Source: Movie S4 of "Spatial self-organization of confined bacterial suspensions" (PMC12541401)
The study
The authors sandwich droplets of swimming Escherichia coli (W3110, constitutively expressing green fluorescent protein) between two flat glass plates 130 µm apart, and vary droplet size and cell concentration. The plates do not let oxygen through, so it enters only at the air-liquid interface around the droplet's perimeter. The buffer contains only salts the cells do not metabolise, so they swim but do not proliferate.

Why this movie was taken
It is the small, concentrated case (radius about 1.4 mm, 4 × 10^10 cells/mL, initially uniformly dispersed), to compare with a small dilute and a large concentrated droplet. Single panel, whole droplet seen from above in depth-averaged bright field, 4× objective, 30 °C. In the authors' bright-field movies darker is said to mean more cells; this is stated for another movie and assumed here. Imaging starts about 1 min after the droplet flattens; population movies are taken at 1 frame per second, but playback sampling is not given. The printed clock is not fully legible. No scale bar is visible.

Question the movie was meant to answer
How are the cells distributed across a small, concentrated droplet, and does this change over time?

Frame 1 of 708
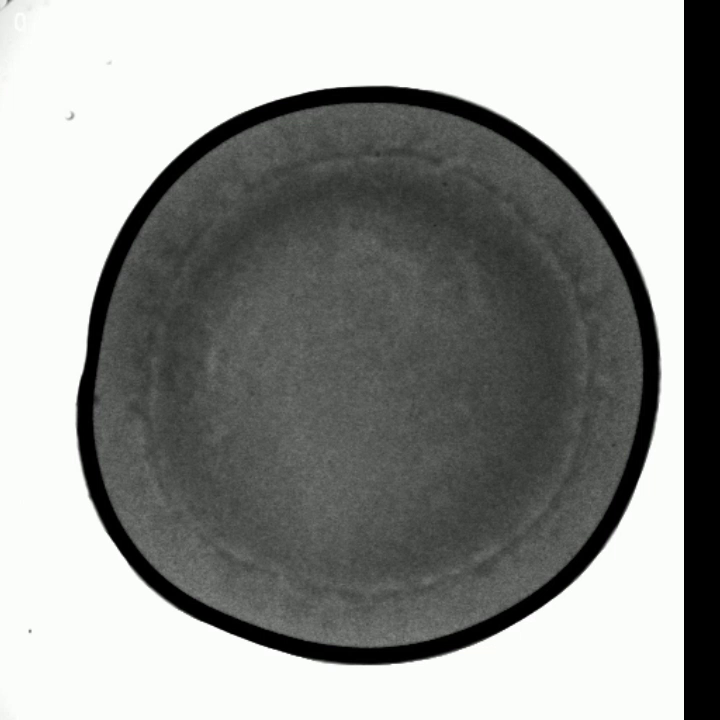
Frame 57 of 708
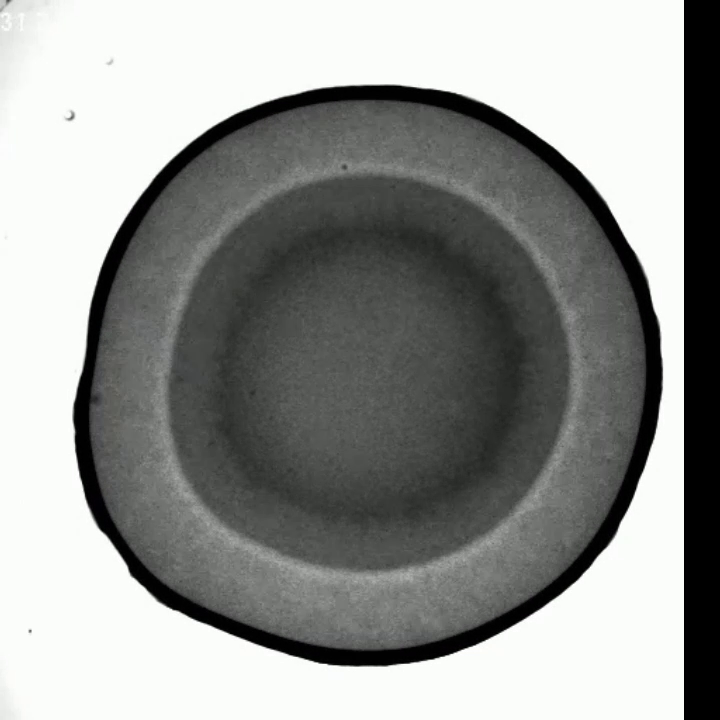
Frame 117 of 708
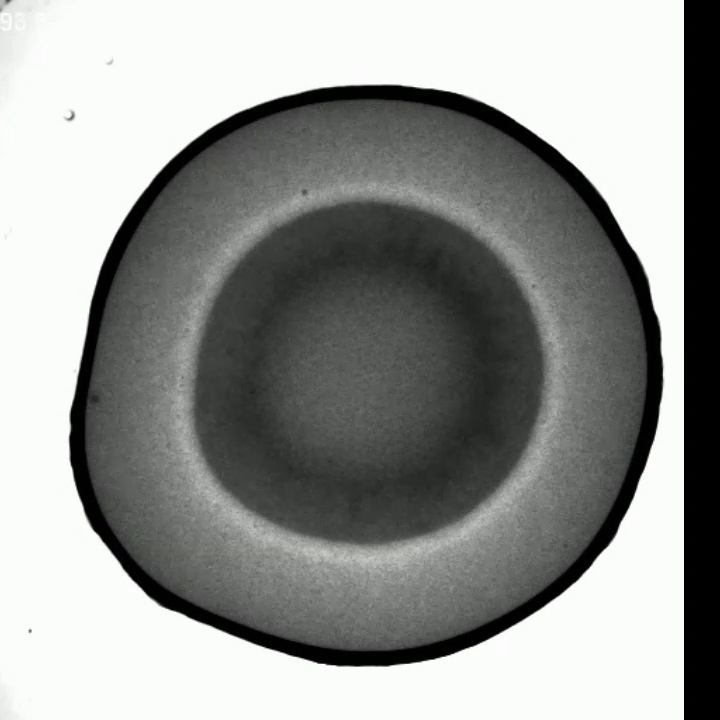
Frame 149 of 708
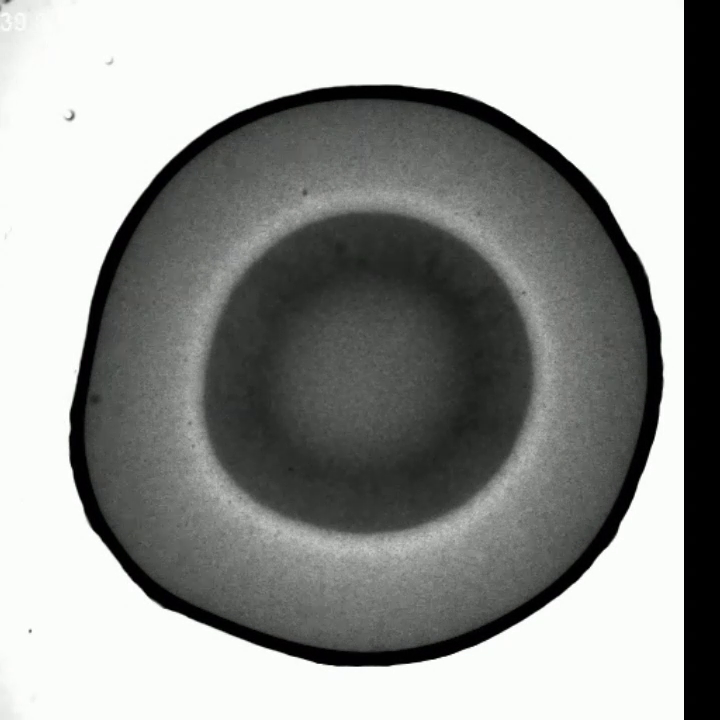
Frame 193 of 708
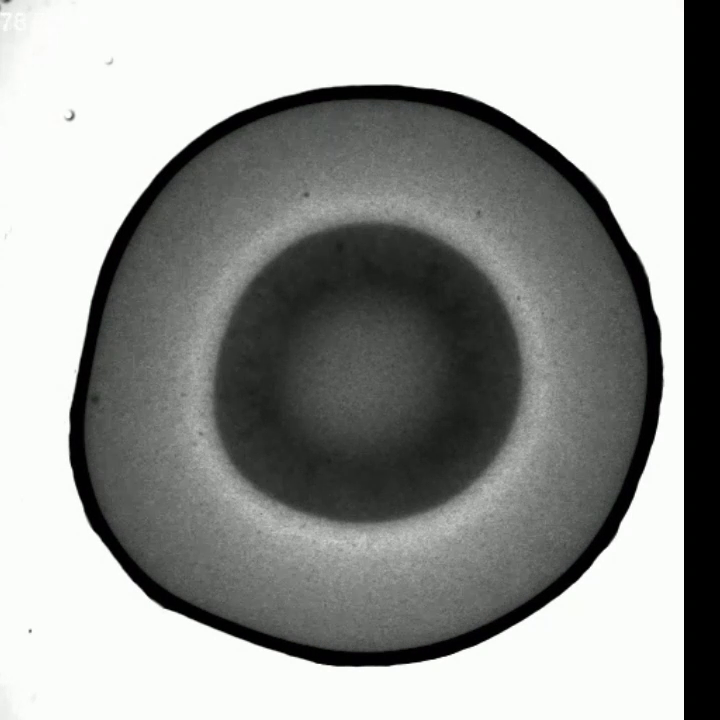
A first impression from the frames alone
The core is hollow: its densest cells form a separate ring that travels inward on its own. Seen: in frames 1-101 the core has three zones: a moderately dark annulus just inside the border, a darker band deeper in, and a paler centre. The band is set back from the border from frame 1 and shifts inward fastest at the start. Between about frames 101 and 182 the outer annulus darkens and merges with it. The paler centre survives as a faint spot until about frame 527. Inference: if cells stopped only where oxygen ends, the densest material should sit at the border, and arrested cells should not travel further in. The band may be dense suspension slumping inward along the lower plate, cells swimming on after oxygen runs out, or a relic of the first minute of oxygen depletion. The background does not describe a hollow core.

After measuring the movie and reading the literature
Dense ring forms inside the bacterial core's edge
In one thin droplet of swimming bacteria, a dense ring sits about 0.3 mm inside the edge of the motionless, oxygen-starved core, around a centre that keeps its starting density for the first 25 minutes; the paper already plots this pile-up and offers a cause, but does not discuss the set-back.

Three points limit the claim. The set-back size did not repeat in the other ordinary droplet. No movie available to me gives calibrated depth-resolved density. And no inward flow could be shown in frames 5-15, when the ring moves fastest.

The ring itself is real in this one droplet. It lies more than 20 px inside the core border in 11 of 12 sectors at frame 1 and 12 of 12 at seven later frames. The gap reaches 62 px, about 300 µm, by frame 11, stays at 52 px or more to about frame 200, then shrinks to 17 px. The ring first moves at about 1 µm/s while the border settles; after about frame 21 the two move in at similar rates. "On its own" therefore holds for about 2.5 min. The outer zone darkens without fully merging. "Hollow" is misleading: centre absorbance stays near its starting value through frame 201. Cells are added around an untouched centre.

Does material move? With an 18 px guard, fine texture between border and ring moves inward in 7 of 8 octants at five start times, frames 11-31, at about 0.8 to 0.5 µm/s, above chance. From about frame 51 to 221 it is static while the ring radius still falls, so that travel is mainly deposition at new places. Centre texture is still, and is not fixed dirt.

The best explanation is the authors': cells brought past the oxygen border stop after about 5 min, sediment and pile up (Fig. S2). Stopping times of many minutes are independently stated for E. coli. The cause is inferred, not tested here; buoyant flow may contribute. Against it: core velocities measured by the authors are near zero, and dye dimming peaks near the border, not at the ring, so an optical contribution is not closed.

In the large droplet a ring forms but hugs the border (16 to 8 px); the viscoelastic droplet shows one briefly, by eye. Simulations show none.

The paper states that cells accumulate near the core periphery, shows ring and paler centre in Fig. 1F,G, and sketches a peripheral mound in Fig. 3A. It does not, in what I read, discuss the set-back, the early run or the missing ring in the model. The finding is mostly in the source; a small quantitative remainder is new.

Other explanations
1. Buoyancy-driven overturning or slumping that carries suspension inward: about 0.4 as a contributor, not exclusive of the best explanation. For: decelerating inward texture in frames 11-31, scalloped streaks, authors infer a vertical top-down flow. Against: SI argues for little vertical variation, Fig. S8 shows little flow in the core at 20-40 µm height. Untested here.
2. Relic of loading or the first minute, later only reshaped: about 0.2 for the ring's origin. For: ring already set back in 11 of 12 sectors at frame 1, and its fastest phase lacks demonstrable texture flow. Against: it keeps darkening and shifts another 60-100 px.
3. Optical ring at uniform density: about 0.07. For: dye dimming does not peak at the ring; black clipping late. Against: approximate attenuation budget, unchanged centre.
4. Drift, exposure or repeated frames: below 0.02.
5. One-dimensional model with instantaneous stopping: insufficient, no ring in S9, Fig. 3 or Fig. S7 with or without enhanced oxygen diffusion.

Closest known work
PMC12541401 (source; opened): nearest. Same: dense core periphery, paler centre, inward stream, delayed stopping, sedimentation. Left as new: numbers only, i.e. the size and time course of the set-back, and static core texture while the ring radius falls.
PMC6534614 (opened): E. coli in a sealed chamber stop at oxygen exhaustion and accumulate in darker, slower regions; stopping time is many minutes with unc intact, and long stopping times produce memory effects. Same: slow stopping shapes density. Differs: light-set speeds, 20 µm chamber, no oxygen border or ring in the passages read.
PMC12806025 (opened): B. subtilis bioconvection in 500 µm chambers with a vertical oxygen gradient; plume lattices with overturning flow. Same: oxygen-driven accumulation and buoyant flow. Differs: no radial oxygen border, immotile core or ring in the passages read.
PMC6525433 and PMC4726332 (not opened): aerotaxis band; vertical oxygen gradient. Douarche 2009 (SI reference 6; not opened): a lead for the delay.

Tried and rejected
Repeated frames and drift (none). Non-conserved optics (about 10% range). One-sided shading: ring in 12 of 12 sectors from frame 5. S5 as replicate: same droplet. Dye dimming as independent confirmation: FAILED, minimum near the border. S3 field too small. Border leakage as the cause of the texture shift: a wider 18 px guard made the shift more consistent, 7 of 8 octants. Fixed dirt as the cause of still centre texture: rejected, correlation 0.15 or less. Texture flow during frames 5-15: not detected; earlier value of -20 px discarded.

